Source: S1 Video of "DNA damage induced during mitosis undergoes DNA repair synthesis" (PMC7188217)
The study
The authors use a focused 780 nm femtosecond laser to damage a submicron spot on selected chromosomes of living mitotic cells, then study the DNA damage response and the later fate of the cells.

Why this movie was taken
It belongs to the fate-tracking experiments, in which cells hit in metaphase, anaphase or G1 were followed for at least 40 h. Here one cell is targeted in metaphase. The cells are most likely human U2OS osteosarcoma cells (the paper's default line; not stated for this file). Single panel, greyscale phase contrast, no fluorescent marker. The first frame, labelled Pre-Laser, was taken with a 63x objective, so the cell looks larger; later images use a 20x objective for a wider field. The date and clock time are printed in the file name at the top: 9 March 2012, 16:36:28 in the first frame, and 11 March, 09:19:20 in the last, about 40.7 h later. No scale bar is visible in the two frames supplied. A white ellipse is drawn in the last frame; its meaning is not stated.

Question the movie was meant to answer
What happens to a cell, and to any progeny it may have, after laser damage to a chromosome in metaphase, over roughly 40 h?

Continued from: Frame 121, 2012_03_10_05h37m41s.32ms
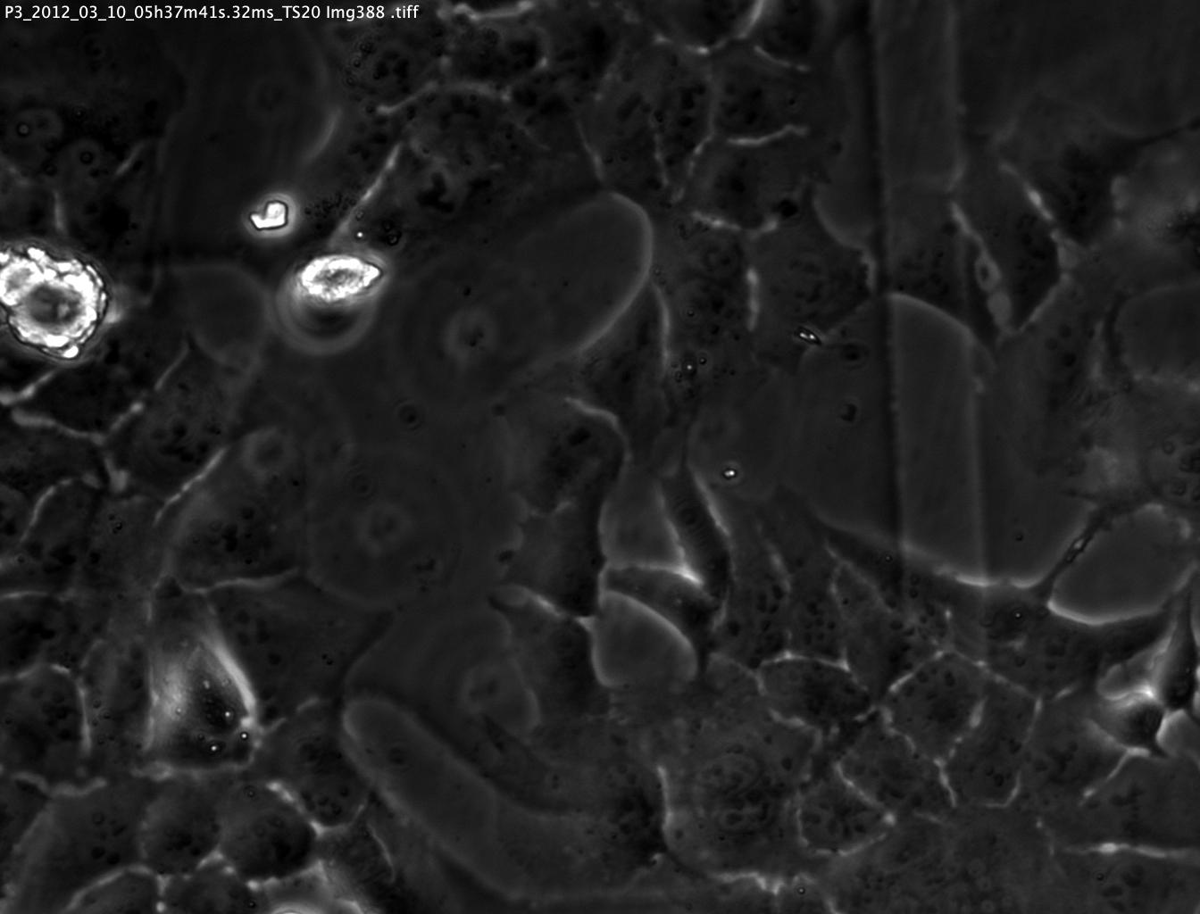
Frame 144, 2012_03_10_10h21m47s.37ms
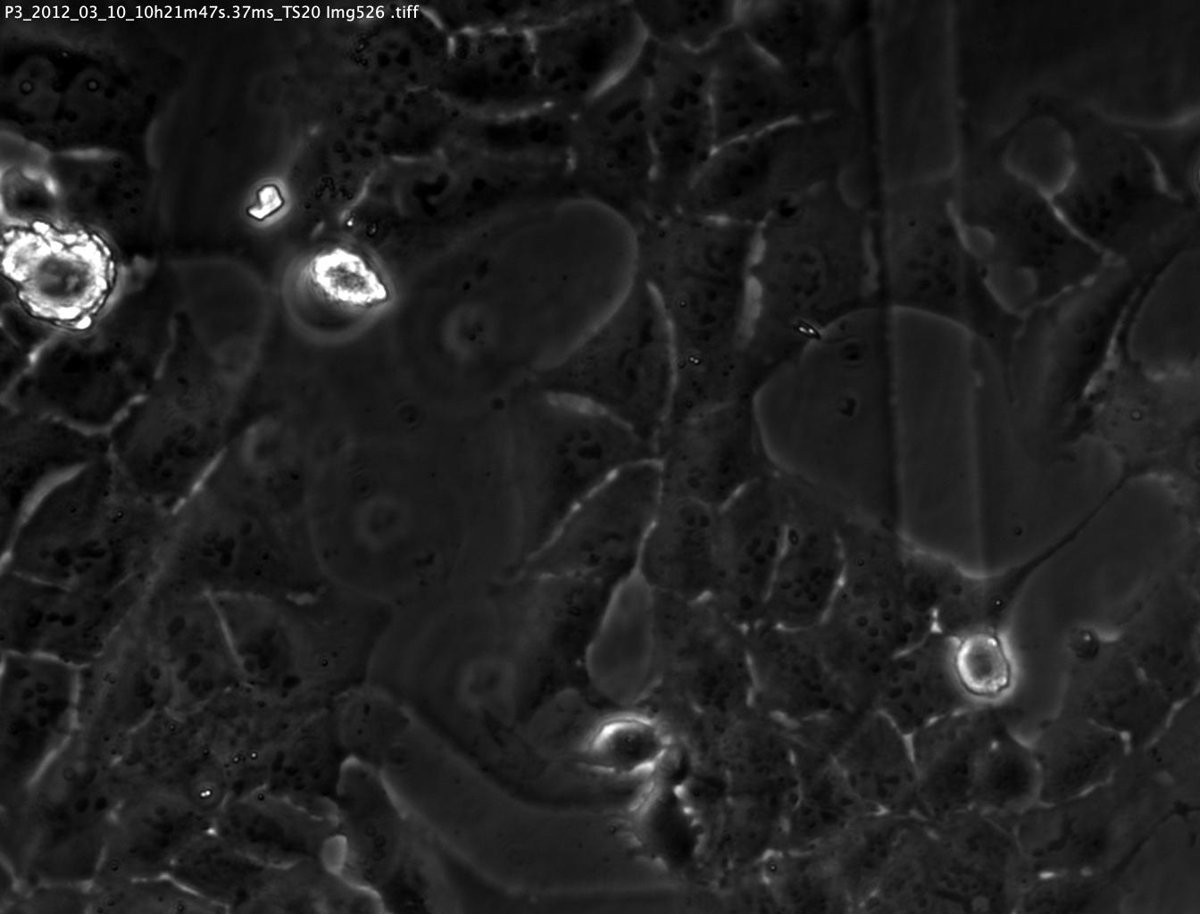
Several untargeted cells complete mitosis while the targeted cell's daughters stay in interphase. Near the second gap, a cell is a sphere at 07:16, a chain of blebbing lobes at 08:05, and flat cells with nucleoli at 08:42. Cells below it and across the main gap follow similar courses. At the lower gap's edge another cell retracts to a spindle shape by 09:07, is a chain of blebbing lobes by 09:57, and forms two unequal-looking bodies by 10:21. This fits cytokinesis, with blebs probably releasing polar cortical pressure before adhesions rebuild.

From 06:14 a circle is drawn round the same two flat cells that I have followed from the targeted division, which supports treating them as the daughters and the earlier mitotic pair as neighbours. They neither round nor bleb, about 17 h after division; ordinary interphase and damage-induced arrest remain indistinguishable.

Beside them, spreading cells close most openings, leaving one smaller. Another cell by the second gap is a sphere from 09:57 to 10:21, probably in mitosis, so the surrounding culture is still cycling.

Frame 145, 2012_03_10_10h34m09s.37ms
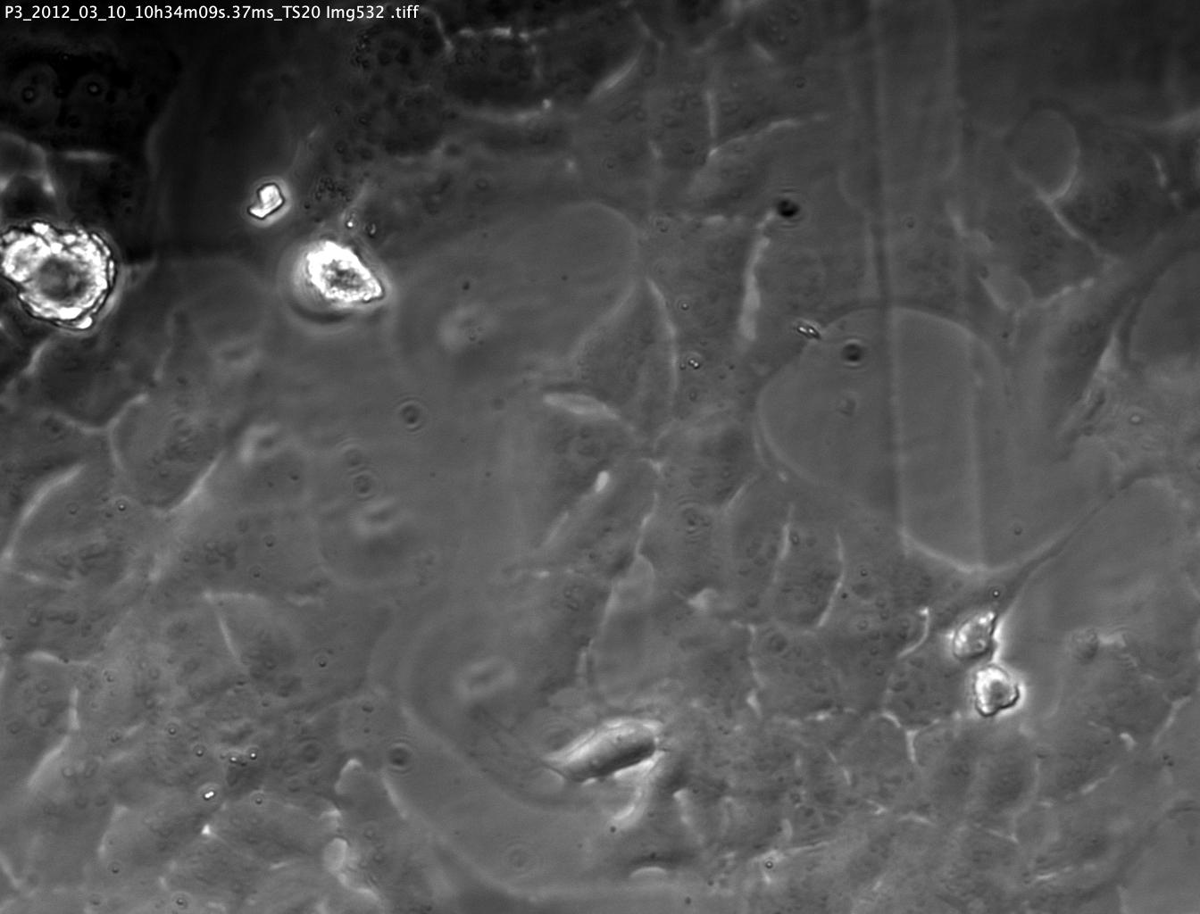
A cell beside the thin strand between two gaps has probably passed through anaphase and is completing cytokinesis. It was a sphere at 09:57 and a single, slightly oval one at 10:21; 12 min 22 s later two smaller rounded bodies lie end to end there, with a narrow junction. So it was held round for at least 24 minutes, but split within 12. Cyclin B loss would let the spindle separate its chromatids and an actomyosin ring pinch between them, though a midbody cannot be seen.

At the edge of the lower gap, the two bodies left by the blebbing division seen from 09:57 are respreading: one has become an elongated, tapered cell, and its ragged-edged partner has flattened and lost contrast. Both are probably rebuilding adhesions as cortical contractility falls.

Neither cell belongs to the targeted lineage, whose two cells stay flat at the main gap's edge. Brighter background even over cell-free areas weakens their nucleoli and leaves their cycle state unresolved.

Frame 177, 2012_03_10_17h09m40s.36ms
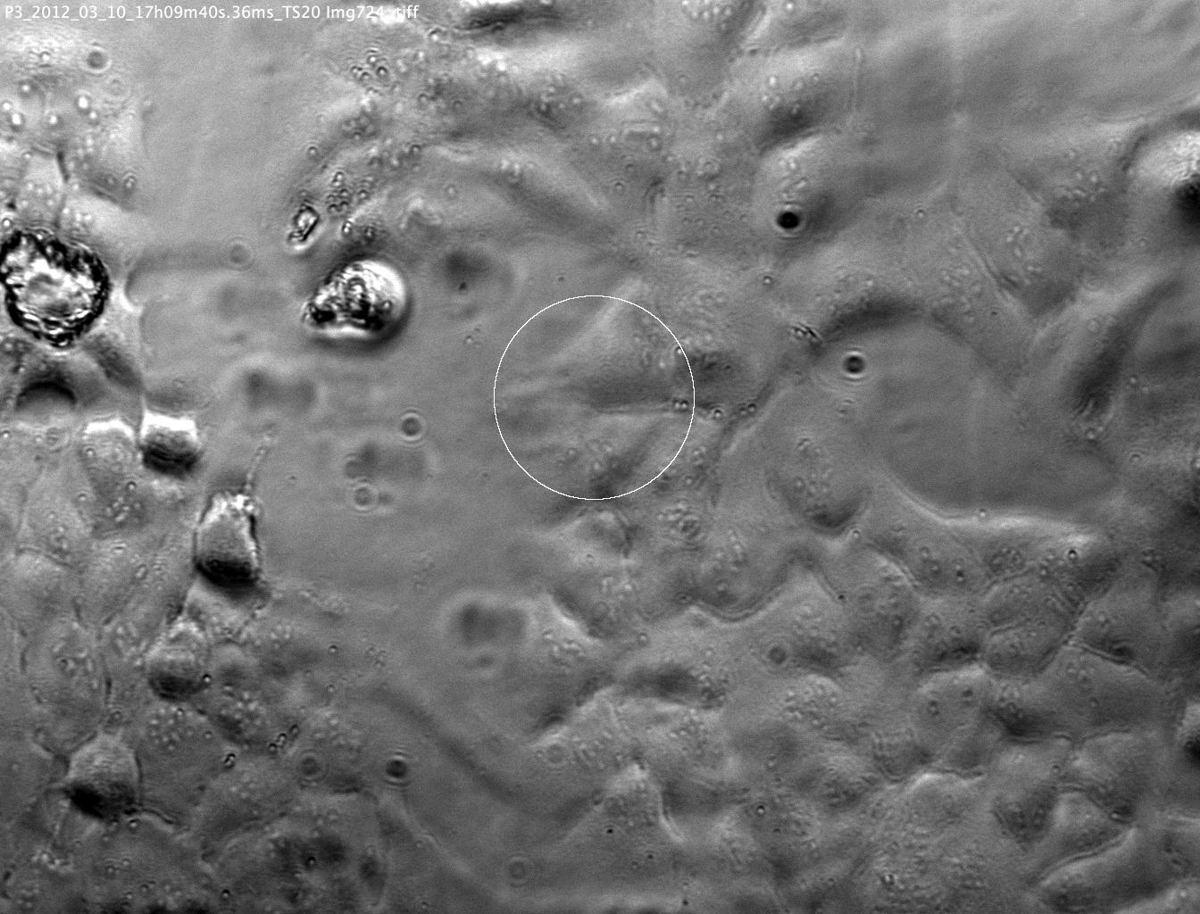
The marked daughters remain in interphase about 24 h after the targeted mitosis. They stay flat within the circle, sharing the thin boundary that now runs toward the main gap, and neither rounds or blebs. This could still be normal interphase, delay or arrest.

Nearby untargeted cells keep dividing. The pair beside the second gap is flat by 11:35, supporting cytokinesis, as is the elongated cell, which fits postmitotic respreading. Across the main gap, a smooth sphere present from 15:43 splits into two touching spheres by 16:20, which bleb and are thick adjoining bodies by 17:09, so they are new daughters. Next to them, a cell that was flat at 16:07 draws in to a triangle by 16:20 and is dome-shaped and rounding by 16:57, leaving a retraction fibre behind it; it is entering mitosis, shedding adhesions faster than its last attachments can release.

Cells also cover much of the second gap's lower part, probably by lamellipodial spreading helped by local divisions. The final frame's relief-like contrast weakens the halo cue and obscures nuclear detail, so I would not read its shading as a change in cell thickness.

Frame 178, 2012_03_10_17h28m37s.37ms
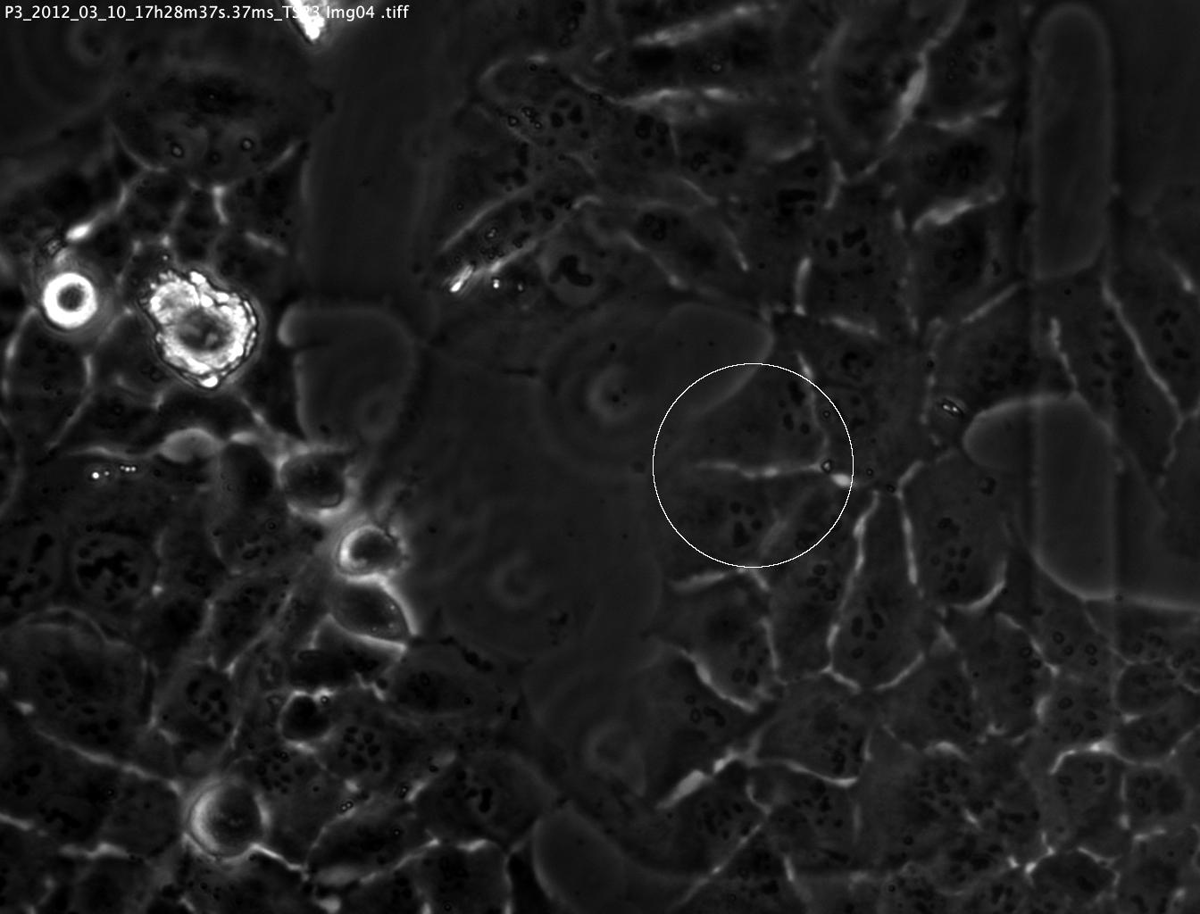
The marked daughters are still in interphase about 24.5 h after division. Restored phase contrast shows dark nucleoli in both cells, on either side of their shared boundary, so each probably has an intact nucleus making ribosomal RNA. Neither rounds, blebs or retracts. A slow but normal cycle and a DNA-damage arrest would look the same.

Across the main gap, the cell that had been rounding up with a trailing fibre is now replaced by a small bright sphere against a flatter, angular cell. It has therefore probably passed through metaphase and cytokinesis since 17:09, and one daughter is flattening before the other. The thick body above it now looks darker and flatter, consistent with respreading after the earlier division.

The granular, rounded body with its smooth swelling has left the gap, and a bright body like it now shows at the edge of the view. The field of view also shifted, so handling the dish probably knocked it loose; a dying cell with little adhesion would come free this easily. A ragged, vesicle-covered mass, perhaps a dead cell, persists beyond the gap among flat, intact neighbours. Neither can be traced to the targeted lineage.

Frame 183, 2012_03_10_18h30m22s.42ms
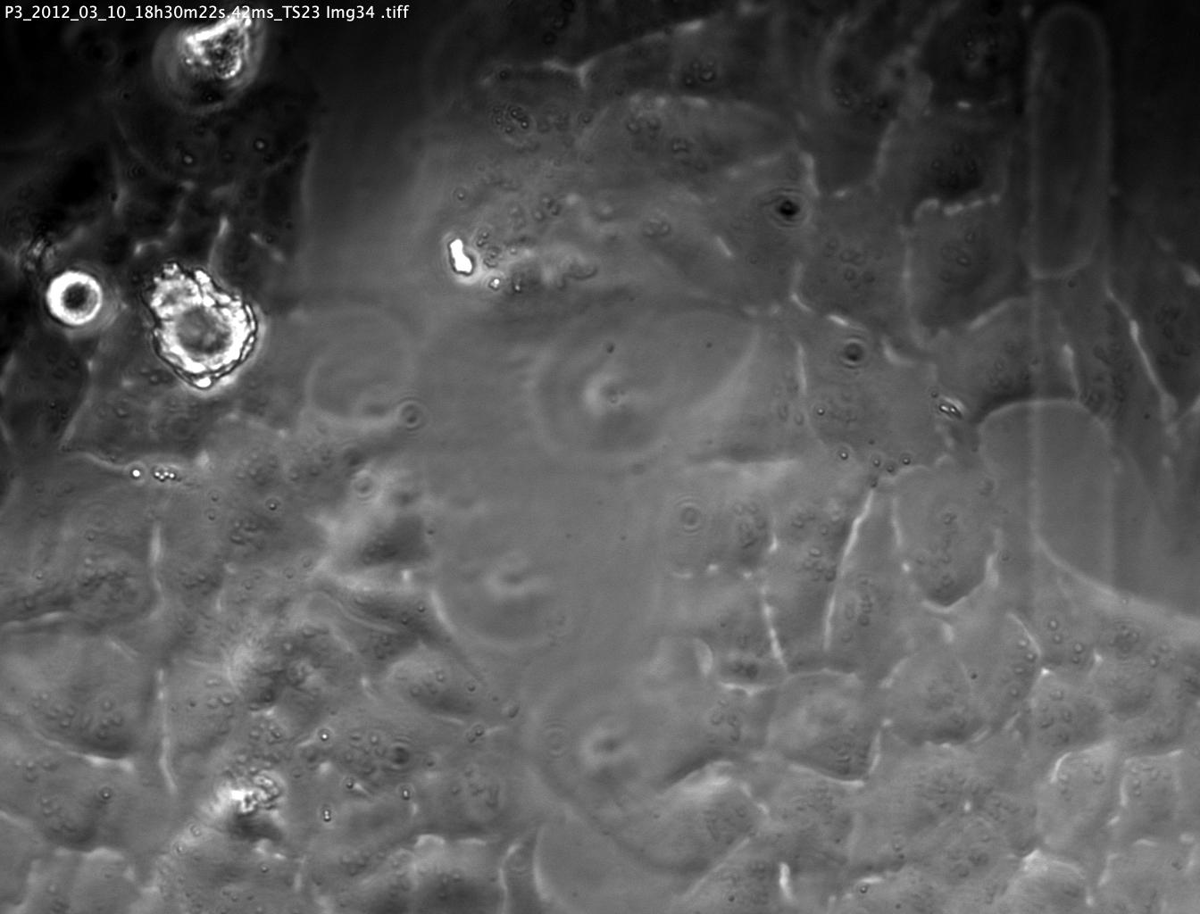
An untargeted cell in the lower part of the culture, well away from the marked lineage, probably passes from metaphase through cytokinesis. It is still a smooth sphere at 17:40, is elongated with a bright cleft by 17:53, and becomes a blebbed, lobed body by 18:05 that is lower and irregular at 18:30. That speed fits anaphase, furrowing and polar blebbing, although I cannot yet count two daughters.

Across the main gap, the small sphere has given way to flatter, angular cells within about 12 minutes. This supports mitotic exit, with adhesions quickly rebuilding.

The ragged mass beyond the gap keeps nearly the same outline for the whole hour, unlike blebbing mitotic cells here, so it is more likely dead. The ring-like sphere beside it is equally static.

The marked daughters show no rounding or blebbing about 25.5 h after division, so they probably remain in interphase. Degraded phase contrast now hides their nucleoli, leaving slow cycling and arrest unresolved.

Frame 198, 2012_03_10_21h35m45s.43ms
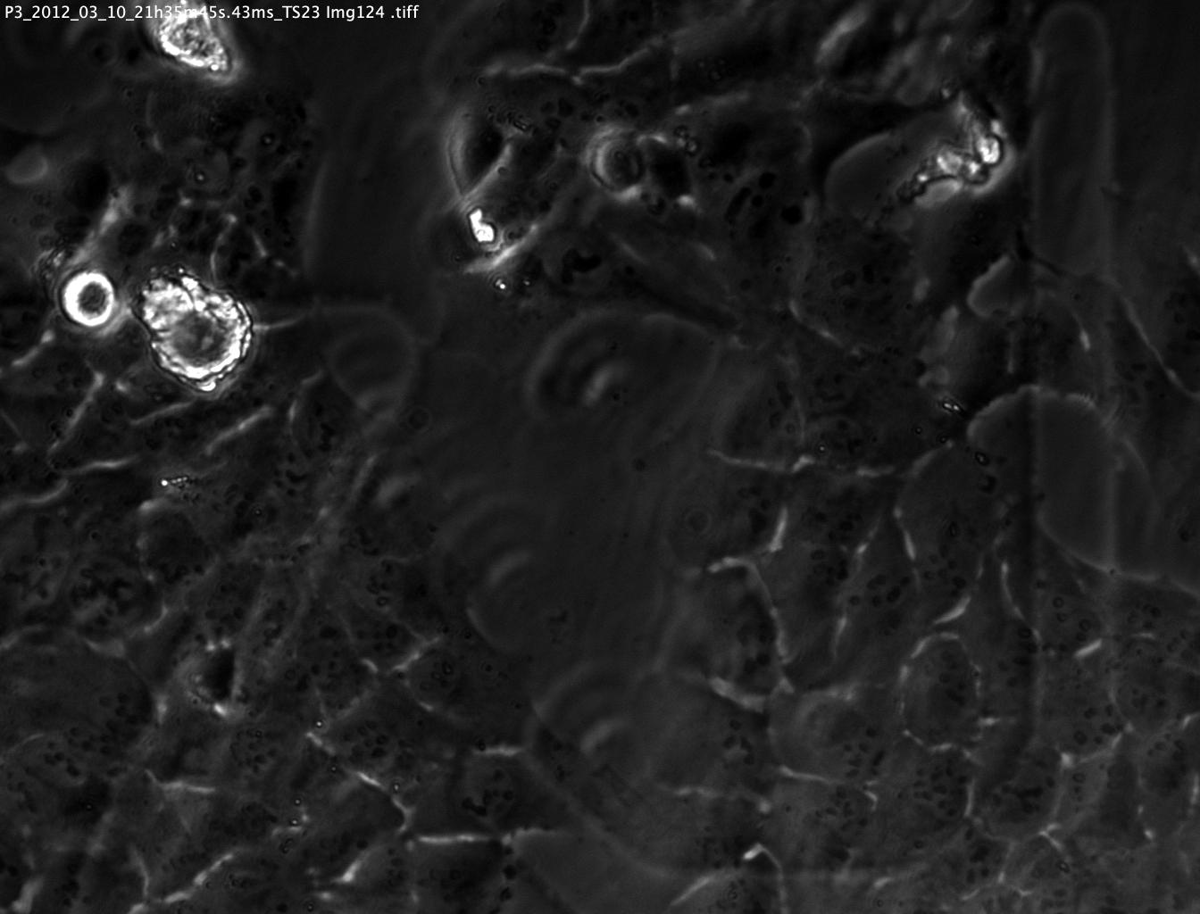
A cluster of untargeted cells along the far end of the monolayer enters and leaves mitosis within about two hours. By 19:32 a cell beside the second gap is thick and angular. By 20:09 it is two bright spheres, and both are flattening by 20:58. A second cell goes from sphere at 20:09 to blebbed lobes at 20:33, then respreads. A third, still spindle-shaped at 20:33, is a sphere by 20:58, splits by 21:23, and is a blebbing, lobed mass by 21:35. These courses fit Cdk1-driven rounding, then furrowing and readhesion.

Two adjacent cells beyond the far edge of the main gap are flat at 20:21 and both rounded by 20:33. By 21:35 each site holds lower, closely paired bodies, probably new daughters. Such synchrony suggests sisters. They are not the targeted daughters: those stay flat at the gap edge throughout, on either side of the boundary they have shared since the targeted division, about 27.5 h earlier on.

The earlier lobed body lower in the culture resolves among flat cells, supporting cytokinesis, while the ragged mass stays unchanged, as a dead cell would.

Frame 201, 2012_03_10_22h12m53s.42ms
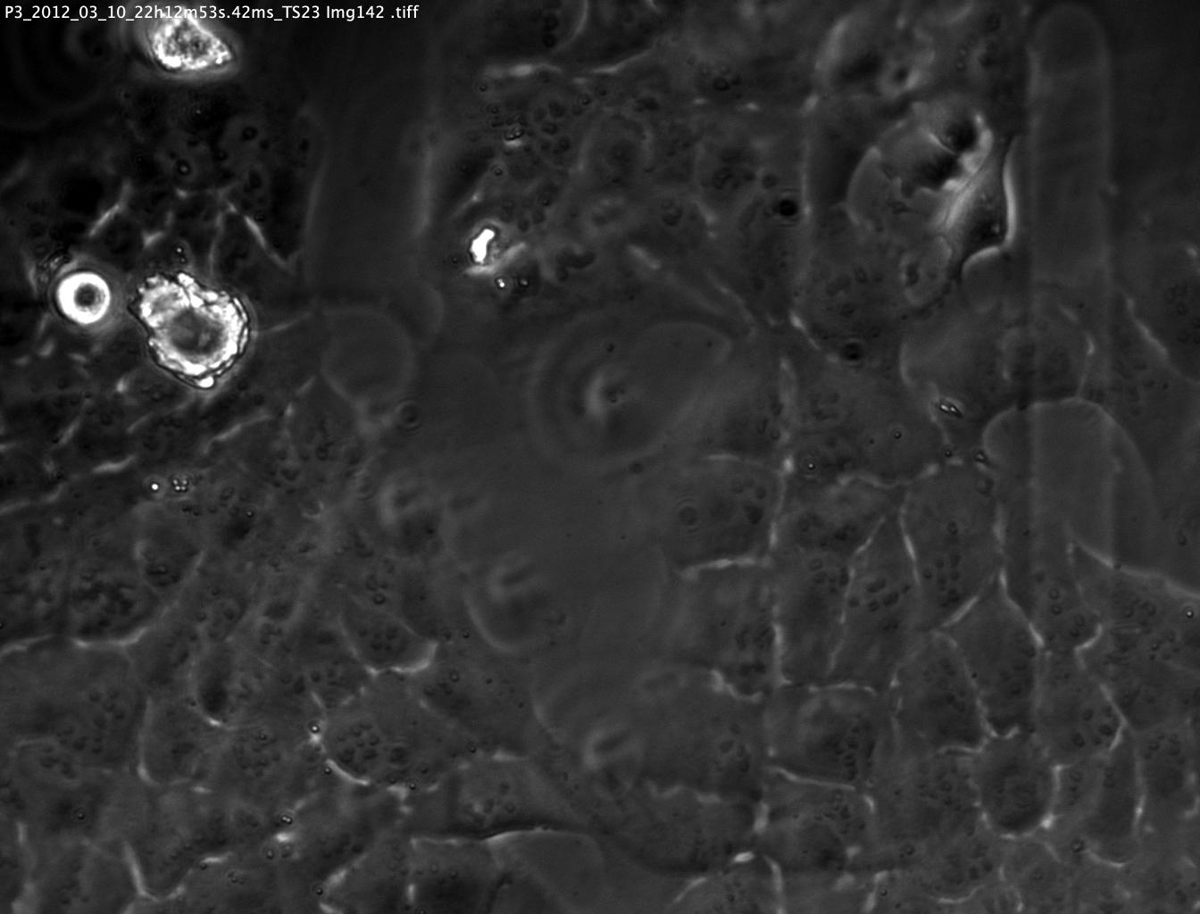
The marked lineage remains in interphase about 29 h after the targeted division. At 21:48 a circle again encloses flat cells with nucleoli at the main gap's edge, and none rounds or blebs by 22:12. Two of them are the daughters, on either side of the boundary that runs toward the gap; the circle also takes in part of a granule-bearing neighbour that has flanked them since the first wide view. So the lineage still has two cells. Slow cycling and damage-induced arrest both still fit.

Meanwhile, the untargeted cells finish mitotic exit. Both members of the synchronous pair have largely flattened by 22:00. The blebbed mass at the far end becomes compact by 21:48 and is two low, spreading bodies by 22:12. The flat cell lying just below them draws into a thick taper over the same half hour, probably an early step of its own mitotic rounding. Cells beside the second gap lose their thick lobes and spread into broad, flat sheets. This timing fits bleb retraction as cortical contractility falls, followed by adhesion and lamellipodial spreading. The ragged mass is still unchanged, as expected of a dead cell.

